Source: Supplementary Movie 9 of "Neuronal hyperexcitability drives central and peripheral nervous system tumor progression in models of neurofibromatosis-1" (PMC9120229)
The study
The authors culture neurons from mice carrying different germline Nf1 mutations, record their electrical and calcium activity, and test how drugs affect it. The Nf1 protein, neurofibromin, is a negative regulator of RAS.

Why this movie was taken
It is the "after" half of a before/after pair (Movie 8 is before treatment). It shows primary retinal ganglion cell (RGC) neurons from Nf1+/neo mice, which carry one inactivated Nf1 copy, after treatment with the pan-RAS inhibitor IN-1 (1 µM). Cells were grown for 10 days and loaded with the calcium dye Fluo-8, shown in grey: brighter means more calcium. Single panel, wide-field imaging with a ×10 objective. The methods give acquisition at 15 Hz and a full field of 1 × 1 mm; no clock or scale bar is visible in the first and last frames, and it is unsure whether the 300-frame file keeps that rate and whole field.

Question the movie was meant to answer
What calcium activity do Nf1+/neo RGC neurons show after RAS inhibition, and does it differ from before treatment?

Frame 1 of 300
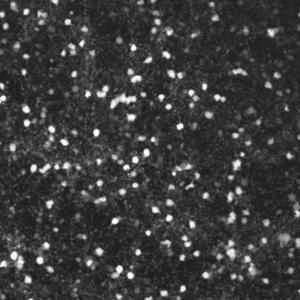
These are retinal ganglion cell neurons, the cells whose axons form the optic nerve, dissociated and grown for ten days, long enough for cultured neurons to regrow neurites. In neurons generally, an action potential opens voltage-gated calcium channels; calcium enters within milliseconds, then pumps, exchangers and buffers clear it over hundreds of milliseconds to seconds. Fluo-8 thus reports spiking as a fast rise and slower decay in the soma. Neurofibromin normally speeds GTP hydrolysis on RAS, so losing one Nf1 copy should leave more RAS active, which could alter excitability through kinase signalling to ion channels. IN-1 has already been applied, so the movie asks whether calcium activity persists when RAS is blocked; the comparison itself needs Movie 8.

At this moment, well over a hundred compact somata hold Fluo-8, mostly as separate cells, with some touching in small clumps and short chains. Their signals range from very bright to barely above background, while the faint, grainy haze between them is probably neurites and out-of-focus cells. This spread cannot yet be read as firing: Fluo-8 is not ratiometric, so a bright soma may be in a transient, have high resting calcium, be heavily dye-loaded, or be unhealthy. Only changes over time will separate these.

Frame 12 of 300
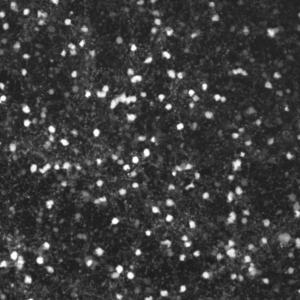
About twenty neurons are clearing calcium together from a shared burst that ended around the start of the recording, so a sizeable set of Nf1+/neo cells fires with RAS inhibited. They are mostly dim somata spread across the lower two thirds of the culture, and they include a small isolated soma, a soma pair and a cell beside a short bright cluster in the lower-left part. Their common signal falls with a time constant of about 5 frames, or 0.3 s if 15 Hz holds, as pumps, exchangers and buffers remove calcium; the isolated soma clears somewhat more slowly. Bleaching or focus drift is unlikely, because neighbouring somata stay steady.

So many cells falling in step makes coincidence unlikely and points to shared synaptic drive or another coupling, although the onset was not recorded. Meanwhile a few other faint cells, far apart in the culture, give a small, brief calcium rise together at about frames 8 to 10, so a second kind of firing is under way. Most cells, including the brightest, do not change, so their brightness probably reflects dye load or sustained calcium rather than transients.

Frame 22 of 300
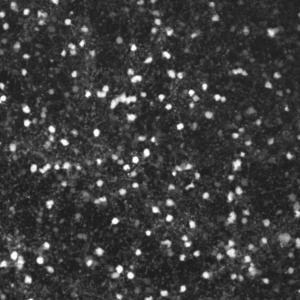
The large set of neurons rests between bursts, while a separate handful of faint cells keeps firing briefly and in step. The cells that had just cleared their calcium ease down to baseline and do not fire again, so the earlier decay looks like the tail of one discrete burst.

The other set is active: a faint soma in the upper-left quarter and another far away, near the right side about halfway down, give small Fluo-8 rises together at about frames 15 and 21, following one at frame 10. Each peaks within about 2 frames and falls over the next several, much shorter than the earlier decay, which fits one or a few spikes rather than a long burst. Being so far apart yet simultaneous at this frame rate, they probably share an input or are linked by long neurites. One dim soma in the lower-right part also rises alone at about frame 18.

The bright somata, including the clumps and chains, hold their signal, which strengthens the view that their brightness reflects dye load or sustained calcium. Under RAS inhibition the culture is therefore not silent here; different cells are firing on different schedules.

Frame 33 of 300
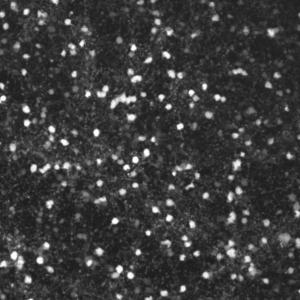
A second population of neurons fires together, and it is not the set that was clearing calcium at the start. Ten dim somata, nearly all in the upper half of the culture, take up calcium in step from about frame 28 and are near their peak by 33. They include one soma in the upper left, one just below a bright cell near the top centre, and several toward the upper right. Their common signal passes its halfway point at about frame 30, so the rise takes roughly 0.3 s if 15 Hz holds. Nearby bright cells stay steady, so a lighting or focus change is unlikely.

Such a rise fits calcium building up over a short burst of spikes. Ten cells joining over less than two frames, across most of the culture's width, makes coincidence very unlikely and points to a coupled circuit, through synapses, gap junctions or a common driver. The lower neurons that were active before stay near baseline, so the two populations can fire separately. The faint, briefly firing cells pause, and the bright majority shows no clear transient.

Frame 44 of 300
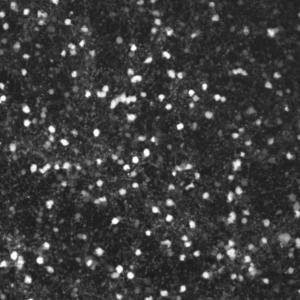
The large network, about twenty dim neurons, fires as one, a few frames after the upper group. The cells are those whose calcium was falling at the start, including the isolated soma, the soma pair and the cell beside the short bright cluster, with others through the centre, the lower edge and the right side. Nearly all pass half-rise at about frames 34 to 36, the isolated soma and its neighbour slightly later at 37; they hold a plateau from 38 to 42 and have begun to decay by 44. A plateau of a few frames before decay fits a burst of spikes followed by clearance.

The tight timing over such a distance makes coincidence very unlikely. It favours a shared drive, probably synapses among these neurons, although electrical coupling or a common active cell could do the same. If 15 Hz holds, this burst comes at least 2.3 s after the one that preceded the recording.

The upper group peaked near 36 and is fading by 44. Its lead of about 5 frames could mean it helped trigger the large network, or that two independent rhythms happened to fall close. The faint, briefly firing cells give two more short transients, at about 40 and 44, and the bright majority remains steady.

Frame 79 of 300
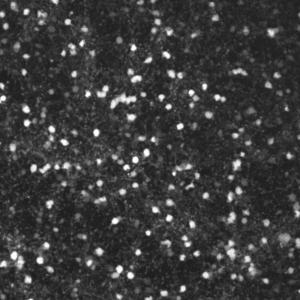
The large network clears its calcium, rests and then fires together again, while the upper group stays silent. By frame 50 the isolated soma, the soma pair and the cell beside the short bright cluster have lost most of their Fluo-8 gain. They stay low through frame 73 and pass half-rise at about frame 75, together with almost all the other members across the lower two thirds of the culture, and are near peak by 79.

This third shared event comes 40 frames after the last, or 2.7 s if 15 Hz holds. A pause of this kind could come from recovery of excitability or of transmitter release after each burst. The upper group, which had fired just before the previous burst, has returned to baseline and does not rise here. The large network therefore does not need it as a trigger, and the two look like separate circuits.

The faint cells that fire briefly add transients at about frames 52, 69 and 79, again together although far apart and at no fixed relation to the other bursts. RAS inhibition has therefore not abolished recurrent, coordinated activity, although the bright majority remains steady.

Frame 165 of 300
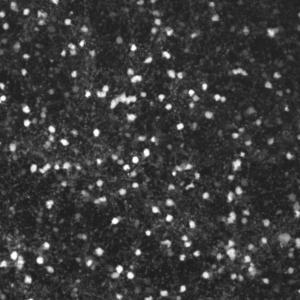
Two circuits burst in alternation, each on its own schedule. The upper group fires at about frames 88 and 146, while the large network, low at those times, fires at about 116 and 162. The large network's spacing is 41 then 46 frames, or 2.7 to 3.1 s if 15 Hz holds; the upper group's is 58 to 60 frames, about 3.9 s. Different periods make a single shared pacemaker unlikely. Each could depend on a pacemaking cell, or on mutual excitation limited by slow recovery, perhaps of potassium conductance or transmitter supply; calcium imaging cannot separate these.

Within each circuit the order of recruitment now shows. In both of its bursts the large network starts in cells toward the lower right, near frames 111 and 160, reaches the soma pair and the cell beside the cluster 3 to 5 frames later, and the isolated soma last, so that cell is still faint at 165. In the upper group, the upper-left soma leads by several frames. Such a spread over 0.3 to 0.5 s is far slower than axonal conduction, so it probably reflects excitation building up from cell to cell.

The faint, briefly firing cells give seven irregular transients in this interval, and the bright majority is unchanged.

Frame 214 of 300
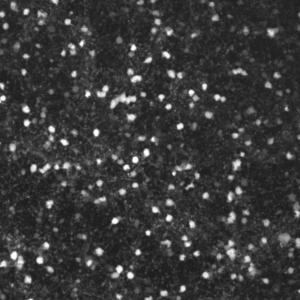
The large network completes one burst and starts the next, this time alongside the upper group. The isolated soma, still faint at 165, is bright by 173, so it was recruited late rather than left out. The network clears most of its calcium by about 181, stays low through 206, and passes half-rise near 211, about 48 frames or 3.2 s after its last onset if 15 Hz holds.

The upper group passes half-rise near frame 208, so at 214 the upper-left soma and the cell below the bright one near the top centre are raised together with the lower-left cells. This does not make them one network. The upper group has kept its own interval of about 61 frames and did not join the burst near 162. Two rhythms of different period must overlap from time to time, as they nearly did around frames 30 to 35. The upper group led by a few frames on both occasions, however, so weak excitation from it to the large network cannot be excluded.

The faint, briefly firing cells continue, with transients near 169, 183, 198 and 210. The bright majority stays steady.

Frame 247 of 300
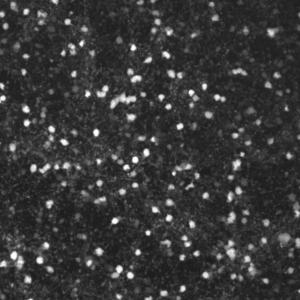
The large network fires again without the upper group, so the two circuits have separated after their overlap. Fluo-8 in the isolated soma, the soma pair and the cell beside the short bright cluster eases by frame 219, falls low by 225 and stays there through 241. Cells toward the right side and lower right start the new burst at about 240, and the lower-left cells follow at 246 to 247, with the isolated soma again among the last. The lag of about 6 frames, or 0.4 s if 15 Hz holds, repeats the earlier order and supports a burst that begins in one part of the network and recruits the rest.

The spacing is about 35 frames, or 2.3 s, shorter than the previous cycle. This favours variable recovery, or a noisy pacemaker, over a strict clock.

The upper group clears its calcium after 214 and stays at baseline through 247, as expected if its own interval is longer. The faint, briefly firing cells give a rapid run of transients at about 217, 224 and 228 and then fall quiet. The bright majority is still steady.

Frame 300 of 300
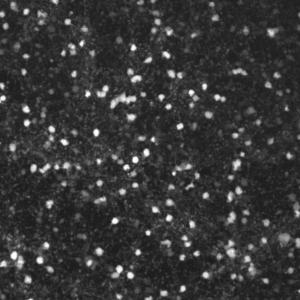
Each circuit fires once more before the recording ends, so coordinated activity lasts throughout with RAS inhibitor present. The large network's burst is already easing at frame 256 and low from 265 to 282. While it is low, the upper group fires alone, passing half-rise near 277, about 69 frames or 4.6 s after its last burst if 15 Hz holds. The large network follows at about 286 to 291, once more starting toward the lower right and reaching the isolated soma last, and begins to fade by 300 as the cells clear calcium. Its interval is about 43 frames, or 2.9 s. The upper group's intervals are longer and have lengthened slightly, which fits a separate circuit with slower recovery.

The faint, briefly firing cells give six more short transients, so all three patterns persist to the end. The bright majority shows no bursts. Near-saturation could hide small events in some of these somata, but most are below full scale. Persistence suggests these rhythms do not require full RAS signalling, provided IN-1 blocked RAS effectively. Whether treatment slowed, weakened or reorganised them needs comparison with Movie 8.

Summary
Cultured neurons fire, calcium enters through voltage-gated channels, and pumps and buffers then clear it; Fluo-8 reports this as a quick rise and slower fall. With the RAS inhibitor present, about forty of roughly 220 visible somata, mostly faint ones, were active in three patterns. A large network of 22 cells across the lower two thirds of the culture was clearing calcium at frame 1 and then burst near frames 35, 75, 116, 162, 211, 245 and 288, every 35 to 48 frames (2.3 to 3.2 s if 15 Hz holds). Its later bursts mostly began toward the lower right and reached a lower-left isolated soma last. A second group of ten cells, nearly all in the upper half, burst near frames 30, 89, 147, 208 and 277, about every 60 frames or 4 s. A few scattered faint cells fired 28 brief, irregular transients in step. Repeated joint firing suggests coupling or shared input, with recovery after each burst probably setting the interval. Most bright somata showed only slow fading, so their signal probably reflects dye load or sustained calcium.

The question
After RAS inhibition, Nf1+/neo RGC neurons still show recurrent, synchronized calcium transients in a minority of cells. The clearest frames are 1, 40, 79 and 214 (large network raised), 95 and 281 (upper group alone) and 22 (both low). Movie 8 shows the same field before treatment, so the same cells can be compared. The large network burst about as often before (seven onsets in 300 frames, median spacing about 49) as after (seven onsets, median about 42). IN-1 therefore did not visibly silence or slow it. Its transients were about 30% smaller after treatment in display units, which could come from dye, bleaching or display scaling. This is one culture with no vehicle control, and neither movie shows how fully RAS was blocked. As a contrast, in another Nf1+/neo culture the coordinated transients of Movie 4 are absent in Movie 5, the same field after the sodium-channel blocker TTX, so such transients can be stopped and depend on spikes.

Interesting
First, the two bursting circuits became less linked. In the second half of Movie 8 the large network and upper group burst together; after IN-1 they mostly alternated (correlation of their mean signals about 0.6 before, 0.1 after). I am fairly sure of the difference, unsure of its cause: it could be RAS inhibition, time or disturbance. Vehicle-treated pairs would test this.

Second, the synchronized cells suggest functional networks. In the mouse retina, gap junctions between ganglion cells, or with shared amacrine cells, produce the most precise joint spiking, while broader correlations also need chemical synapses (PMC3720567). Recruitment over several frames here looks slow, so culture-formed synapses are a reasonable guess; contaminating amacrine cells are possible. Glutamate-receptor and gap-junction blockers, plus RBPMS staining of the active cells, would separate these.

Third, the briefly firing cells show no such transients in Movie 8. They fire within about one frame of each other although two are two thirds of the field width apart. They may be newly active, driven by one far-reaching axon. I am confident of the timing, not of the cause; spike recording from one while imaging another would help.

Fourth, the kymograph shows one bright upper-left soma dimming gradually to about half its signal above background, while most bright somata lose only about a tenth. The small general loss fits bleaching; this cell's extra loss could be falling resting calcium, dye leak or poor health. A ratiometric dye and a viability stain could separate these.

